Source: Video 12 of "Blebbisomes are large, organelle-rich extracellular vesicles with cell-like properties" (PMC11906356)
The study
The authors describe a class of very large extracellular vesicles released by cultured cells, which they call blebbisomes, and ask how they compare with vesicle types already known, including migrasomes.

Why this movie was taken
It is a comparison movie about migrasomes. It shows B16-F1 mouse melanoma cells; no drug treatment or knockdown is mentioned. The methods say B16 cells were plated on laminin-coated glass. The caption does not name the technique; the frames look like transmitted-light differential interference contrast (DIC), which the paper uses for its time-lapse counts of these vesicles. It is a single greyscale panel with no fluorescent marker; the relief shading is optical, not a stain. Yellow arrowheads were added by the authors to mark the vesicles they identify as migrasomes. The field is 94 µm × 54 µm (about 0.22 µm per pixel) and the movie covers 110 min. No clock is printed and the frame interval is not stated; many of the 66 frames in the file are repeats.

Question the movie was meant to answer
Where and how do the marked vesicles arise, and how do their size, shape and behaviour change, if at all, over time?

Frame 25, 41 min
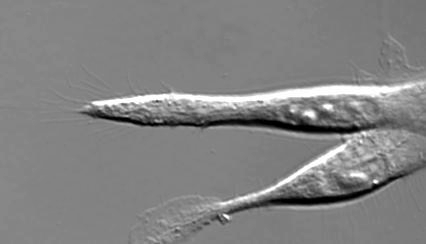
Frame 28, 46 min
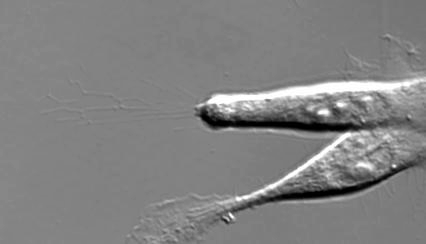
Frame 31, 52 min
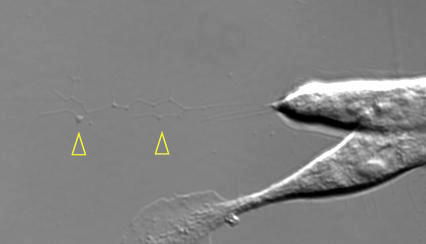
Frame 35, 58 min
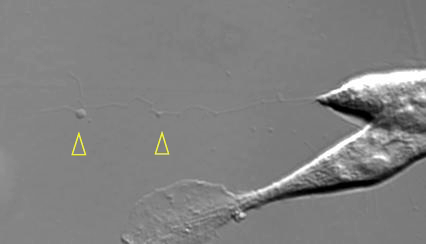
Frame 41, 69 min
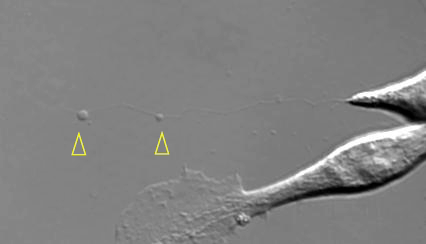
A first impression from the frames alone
Merging tethers alone cannot fill the growing vesicles; most of the added volume must be fluid from elsewhere. The notes measure the outer vesicle growing from about 1.5 to 2.1 µm and the inner from about 1.1 to 1.5 µm. If both are spheres (inference), the outer gains about 6.8 µm² of membrane and 3.1 µm³ of volume. A collapsing tube supplies volume and area in the ratio diameter/4, so tubes alone would have to be about 1.8 µm wide to supply both, whatever their length. Even a hemisphere on the glass would need tubes about 1.2 µm wide. The fibres look far thinner. Tethers could still supply the membrane: about 22 µm of tube would do it if the diameter were 0.1 µm, which is an assumed value. The fluid would then have to flow along the tether from the cell or cross the membrane. Tether merging explains area but not inflation, which the notes do not separate.

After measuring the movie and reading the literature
Growing migrasomes gain content, not shown to dilute
In six of six vesicles measured on trails left by retreating melanoma cells, optical content rose as the vesicles grew, but these movies cannot show whether the filling fluid came from the trails, the cell or the medium, because neither the trail width nor the vesicle shape can be resolved.

When a melanoma cell withdraws, it leaves fine tethers, and migrasomes swell on them. The first reader argued that merging tethers supply the vesicles' skin but not their filling.

Three tests that this needs came out undecided or could not be run. Vesicle shape: ball, flat disc and hollow shell fit nearly equally well. Tether width: blurred to about 0.66 µm, so 0.1 and 0.3 µm look alike. Flow or water entry: no dye, bleaching or osmotic change was made. The source of the fluid is therefore inference.

What is seen is growth. Fitted diameters rise from 1.44 to 2.16 µm and from 1.09 to 1.44 µm, then level off, on four distinct frames in the window. Integrated DIC shading, which does not depend on shape, rises 2.9±0.4 and 3.4±1.7 fold. All four vesicles measured in Video 13 also gain content, making six of six in two movies. Solids therefore probably enter as the vesicles grow, although new membrane on a dilute vesicle is not excluded.

The tethers could supply those solids. Over frames 31-41 traced tethers lose 3500-6200 units, depending on window and background correction, and the two vesicles gain about 6300. Against this, the steps do not match: early length loss is partly zipping, since length falls by 39 µm but content by only about 1800, and from frame 35 to 41 the stretch holding the vesicles loses about half of what they gain. In Video 13 one vesicle keeps growing after its fibres have largely faded, and tether content could not be measured there.

The reader's arithmetic is right, but the 1.8 µm threshold is too strict. It assumes that all absorbed membrane stays in a smooth sphere. Without that, tethers of about 0.33-0.46 µm would supply the volume. At 0.1 µm, as in a published model, they would supply only 5-9% of it, and membrane close to or above what is needed. So the claim that most fluid comes from elsewhere is plausible, about 55%, and conditional on spheres and thin tethers.

The source paper says migrasomes form by 'ballooning' and counts them. The nearest work, PMC11900186, already separates area from volume and drives bulging with water entry. What is left is a rough content comparison in unshocked cells, in one movie. Calibrated phase imaging with a cytosolic dye, plus electron microscopy of tether width, would settle it.

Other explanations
1. Water alone entering a sealed vesicle, with only new membrane adding optical content. For: area scaling (2.25) is about 1.5 SD from the measured 2.9±0.4; hollow-shell fits are only slightly worse. Against: content rises in 6 of 6 vesicles. As sole process about 20%; untested directly.

2. Cytosol flowing from the cell along the tether. For: the tether still reaches the cell during frames 31-41; a published estimate of fibre-to-cell cytoplasm exchange is about 4 min, against 17 min here; the 35-41 shortfall leaves room for another supply. Against: no flow is seen, and the whole-window match to tether loss does not require it. About 30%.

3. Wide or bundled tethers (0.33-0.46 µm effective) supplying everything. For: fibres zip together between frames 28 and 35; tether moment of 20-30 per px equals about 0.33 µm at the vesicle's refractive index. Against: step mismatch, late growth of Video 13 vesicle B, and excess membrane with no visible destination. About 30%.

4. Flat pads, so that little volume is gained. For: disc fits tie with ball. Against: nothing decisive; content still rises. About 15%.

5. Focus or display artefact. Against: plateau, repetition in 4 of 4 Video 13 vesicles, noisy but flat debris. About 5%.

These overlap; mixtures are likely.

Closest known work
Nearest: PMC11900186 (opened). Same: area and volume treated separately; added lumen volume at fixed area drives junction bulging; 50 nm tube radius; separate bulging, cytoplasm and membrane exchange times. Differs: imposed hypotonic shock, bulges lost in 3-5 min. Left as new: a rough optical-content comparison of vesicles and tethers during spontaneous growth, in one movie.

PMC9950420 (opened): two-stage growth; swellings at transiently constant tube volume, slow liquid flow to the reservoir. No live volume budget in the passages read.

PMC12614892 (opened): hypotonic shock makes migrasome-like structures, larger at lower osmolarity; SWELL1 knockdown enhances them. Differs: engineered.

PMC12408842 (opened): review of nucleation, maturation, expansion and junction pearling. PMC7617726 (opened): only references matched. A 2024 osmotic-stress paper cited there and the review PMC11473597 were not opened.

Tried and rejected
- Ball, disc and shell fits with free blur: shape not decided.
- Scaling of content with size: cannot separate area from volume law.
- Tether width from profiles: blur-limited, about 3 px peak to trough.
- Tether budget robustness: trace jitter SD 140-800; loss depends on window (4720, 4872, 4225, 3485 for half-widths 3-6 px); empty-background copies of the traces are biased negative.
- Thin frame-31 lines give near-zero moments although visible, so tether content is undercounted; frame 28 not used.
- Fan contrast in Video 13: failed its positive control.
- Absolute refractive index: no calibration.

